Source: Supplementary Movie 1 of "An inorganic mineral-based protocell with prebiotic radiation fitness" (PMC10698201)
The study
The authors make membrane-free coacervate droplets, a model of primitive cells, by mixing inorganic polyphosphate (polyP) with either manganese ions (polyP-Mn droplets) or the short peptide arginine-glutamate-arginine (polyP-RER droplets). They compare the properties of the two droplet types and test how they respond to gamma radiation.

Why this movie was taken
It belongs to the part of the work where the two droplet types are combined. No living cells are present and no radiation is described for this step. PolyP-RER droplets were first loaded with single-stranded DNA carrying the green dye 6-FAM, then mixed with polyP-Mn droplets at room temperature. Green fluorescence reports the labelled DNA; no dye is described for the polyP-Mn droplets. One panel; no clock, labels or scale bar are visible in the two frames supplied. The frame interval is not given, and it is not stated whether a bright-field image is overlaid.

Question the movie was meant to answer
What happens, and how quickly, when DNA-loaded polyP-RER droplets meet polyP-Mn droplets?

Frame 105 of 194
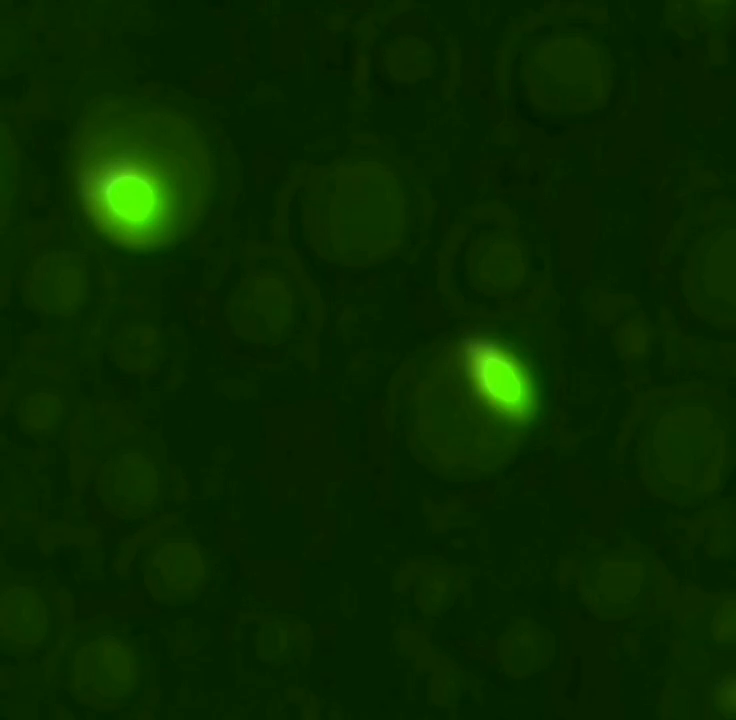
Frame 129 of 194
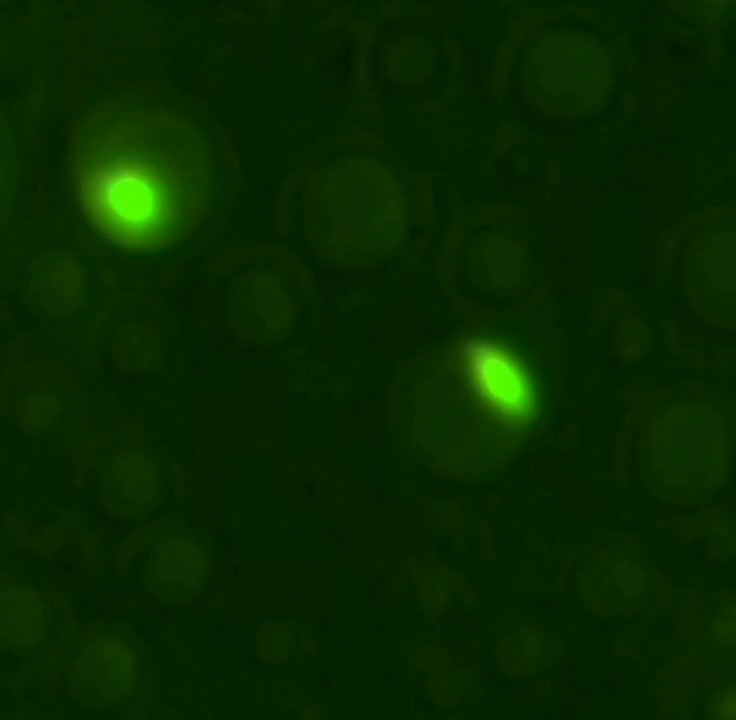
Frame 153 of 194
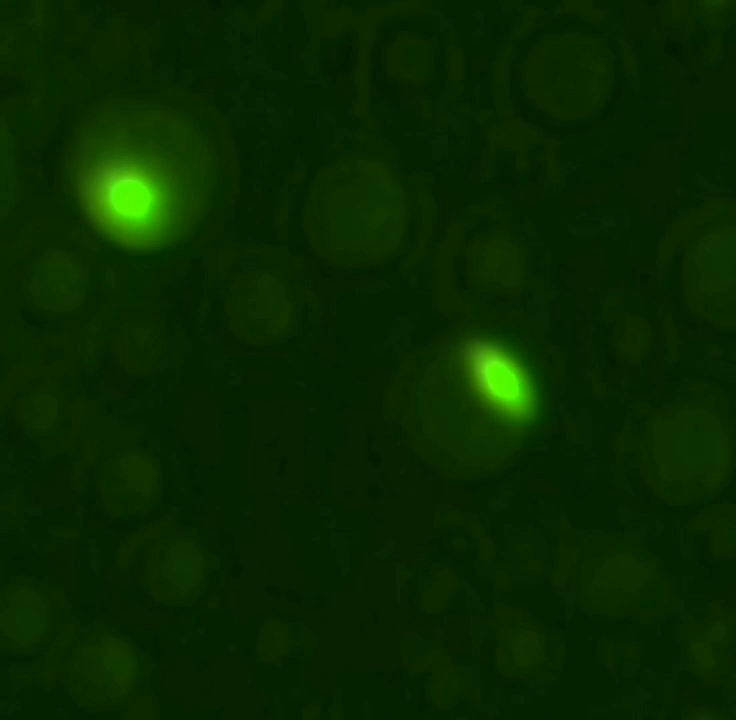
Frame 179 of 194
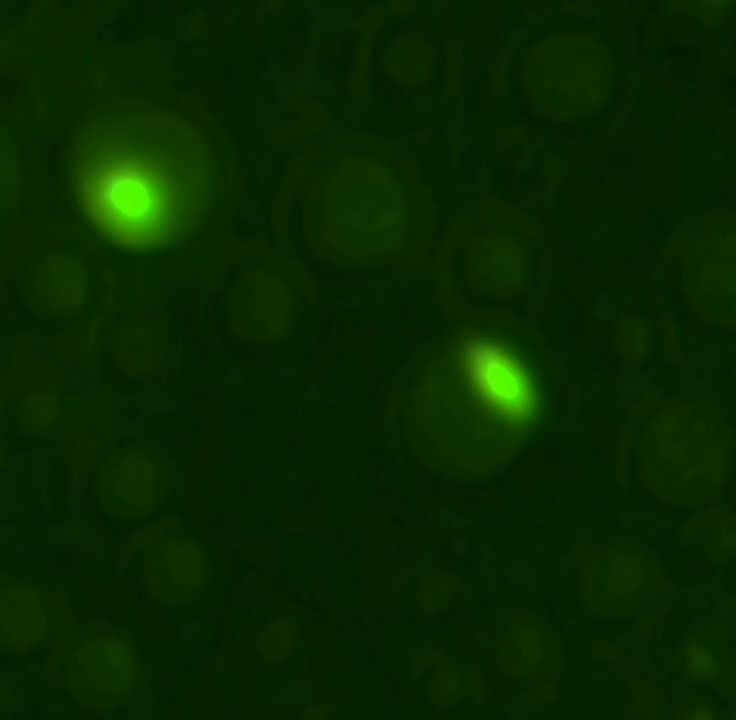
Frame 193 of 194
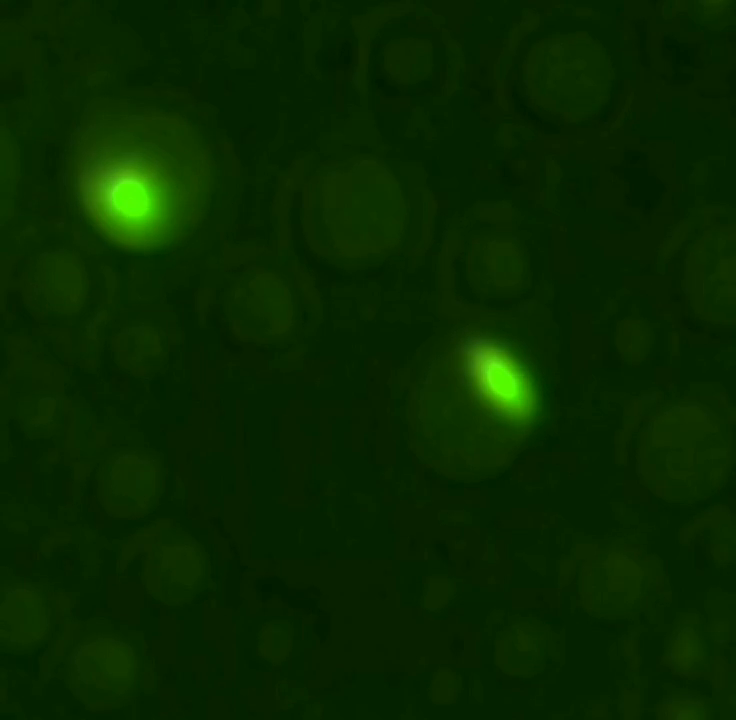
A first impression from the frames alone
The joined polyP-RER liquid rests as a persistent lens centred on its partner's rim, without blending. Seen: after contact the DNA is a compact, pointed, biconvex body lying nearly tangent to the partner's edge. Its centre sits close to the rim, and it keeps its place and tilt through several new exposures while the partner's far interior does not detectably brighten. Known: three immiscible liquids with balanced interfacial tensions can rest partly engulfed, with a lens or Janus shape. Inference: two condensates sharing the same polyanion (polyP), differing only in the cation, stay immiscible and form a two-compartment hybrid. Coexistence is notable because manganese and peptide should both be free to exchange through the shared polyP. Overlap at different depths, with light bent by the large droplet's edge, is still possible.

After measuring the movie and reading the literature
DNA droplet flattens at its partner's edge
In one pair, a DNA-loaded droplet that joins a second kind of droplet flattens along its partner's edge and keeps that shape for the last few seconds of the movie, but the image cannot tell whether it pokes out or lies just inside.

The test that matters most, whether the DNA droplet is exposed to water or covered, cannot be run on this file: it needs z-stacks and a label on the polyP-Mn liquid. The nearest substitute was undecided. A flattened body forced to lie wholly inside its partner's rim fits as well as one allowed to stick out, in 3 of 3 exposures.

What is seen is real, in one joining event of one. Each exposure is repeated about twelve times, leaving some seventeen independent images. A dim wedge first bridges the droplets (frames 92-104, one exposure). From frame 105 the DNA body is flattened along the partner's edge, with axis ratio 1.71-1.75 in 8 of 8 exposures, against 1.03-1.14 in the last exposures before contact. Earlier it was 1.26-1.40 while isolated, so part of its shape varies for other reasons. Its position then changes by less than 0.5 px. A sphere fits clearly worse, but a lens and an ellipsoid tie, so the pointed outline is unresolved. Summed signal rose from 587k to 709k at contact, so clipping or focus also changed and volume cannot be checked.

The interpretation is partly supported. The DNA-rich liquid stays a separate compartment for about three seconds (inference from Fig. 5c's labels). "Without blending" is barely tested: polyP-Mn excludes this DNA anyway, and DNA in polyP-RER recovers only about half in a minute after bleaching. A dark partner is expected even if peptide and manganese exchange. "Persistent" is too strong: two polyP-RER-DNA droplets need 10-15 s to round up. Lack of creep argues against smooth slow engulfment, not against a stall. The second pair, 1 of 2, does not straddle its rim: its body is rounder and centred at about 0.3-0.4 of the radius. Finished protocells mostly show round bodies apparently inside. I put partial engulfment at 0.5, a covered flattened body at 0.35, and equilibrium partial engulfment at 0.2.

The paper prints this image as its 4-s panel, while the text says the DNA droplet was encapsulated within 4 s and invokes complete wetting. For this pair, the movie does not demonstrate complete encapsulation, nor does it refute it. It says nothing about how well other protocells shield DNA.

The physics is known. Protein-RNA condensates show every engulfment state, set by interfacial tension; coacervates sharing an anion coexist and can be partly wetted. What would be new is only this pair of materials, once confocal stacks over minutes on many pairs show an exposed lens.

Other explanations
Probabilities are for the geometry seen, together with 0.5 for partly engulfed. 
1. Flattened body just inside the rim, under a thin polyP-Mn skin: about 0.35. FOR: constrained fit equal to free fit in 3 of 3 exposures; centre inside the rim. AGAINST: an enclosed droplet has no evident reason to flatten at rest (inference). 
2. Sphere at another depth, or light bent by the partner's edge: about 0.12. FOR: widefield, no z-stack; summed signal jumped at contact. AGAINST: sphere fit clearly worse; a wedge bridges the two first; the other pair's shape did not change at frame 105. 
3. Motion blur or repeated frames: below 0.03; 8 separate exposures agree. The wedge may contain motion blur. 
A separate question is fate: a stage on the way to full encapsulation is about 0.5 likely whatever the present geometry. FOR: polyP-RER-ssDNA droplets need 10-15 s to round up with each other (Supp. Fig. 16b), longer than the ~3 s seen. AGAINST: it changed shape in one or two exposures and then moved under 0.5 px; a pinned stall is not excluded.

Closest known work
Nearest: PMC7870978 (opened): preformed protein and protein-RNA condensates stay immiscible with non-, partial or complete engulfment set by interfacial tension, contact angles measured, stable >24 h. Same morphology class and physics; what is left as new here is only the material pair (polyP-Mn with polyP-RER-DNA), and only if exposure is shown. 
PMC12232295 (opened): UTP/pLL/R10 coacervates sharing an anion go from nested to partially wetted; there an interfacial protein is needed. 
PMC7492283 (opened): polyK and polyR phases sharing UTP coexist; a shared anion need not cause mixing. 
PMC6189964 (opened): kinetics can hold a partly engulfed state that is not equilibrium. 
PMC12716314, PMC8179374 (abstracts only): multiphase coacervate organisation. 
PMC10698201 (opened): source.

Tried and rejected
Withdrawn from my first report: the argument that half-maximum beyond the rim shows protrusion, and rough contact angles; the constrained fit removes both. Circle fits in checks (upper left) started from wrong centres; refitted in checks. In a check the sphere held inside the rim ended at centre 52 and radius ~10 px, i.e. it hit the limit, so it is a constrained failure, not a size estimate. Volume and signal conservation unusable (clipping, blur, fading). Upper-left interior (85-104 levels) is a poor positive control for DNA spread because glare contributes. Searches for metal-polyP/peptide Janus droplets found only the source as directly relevant.

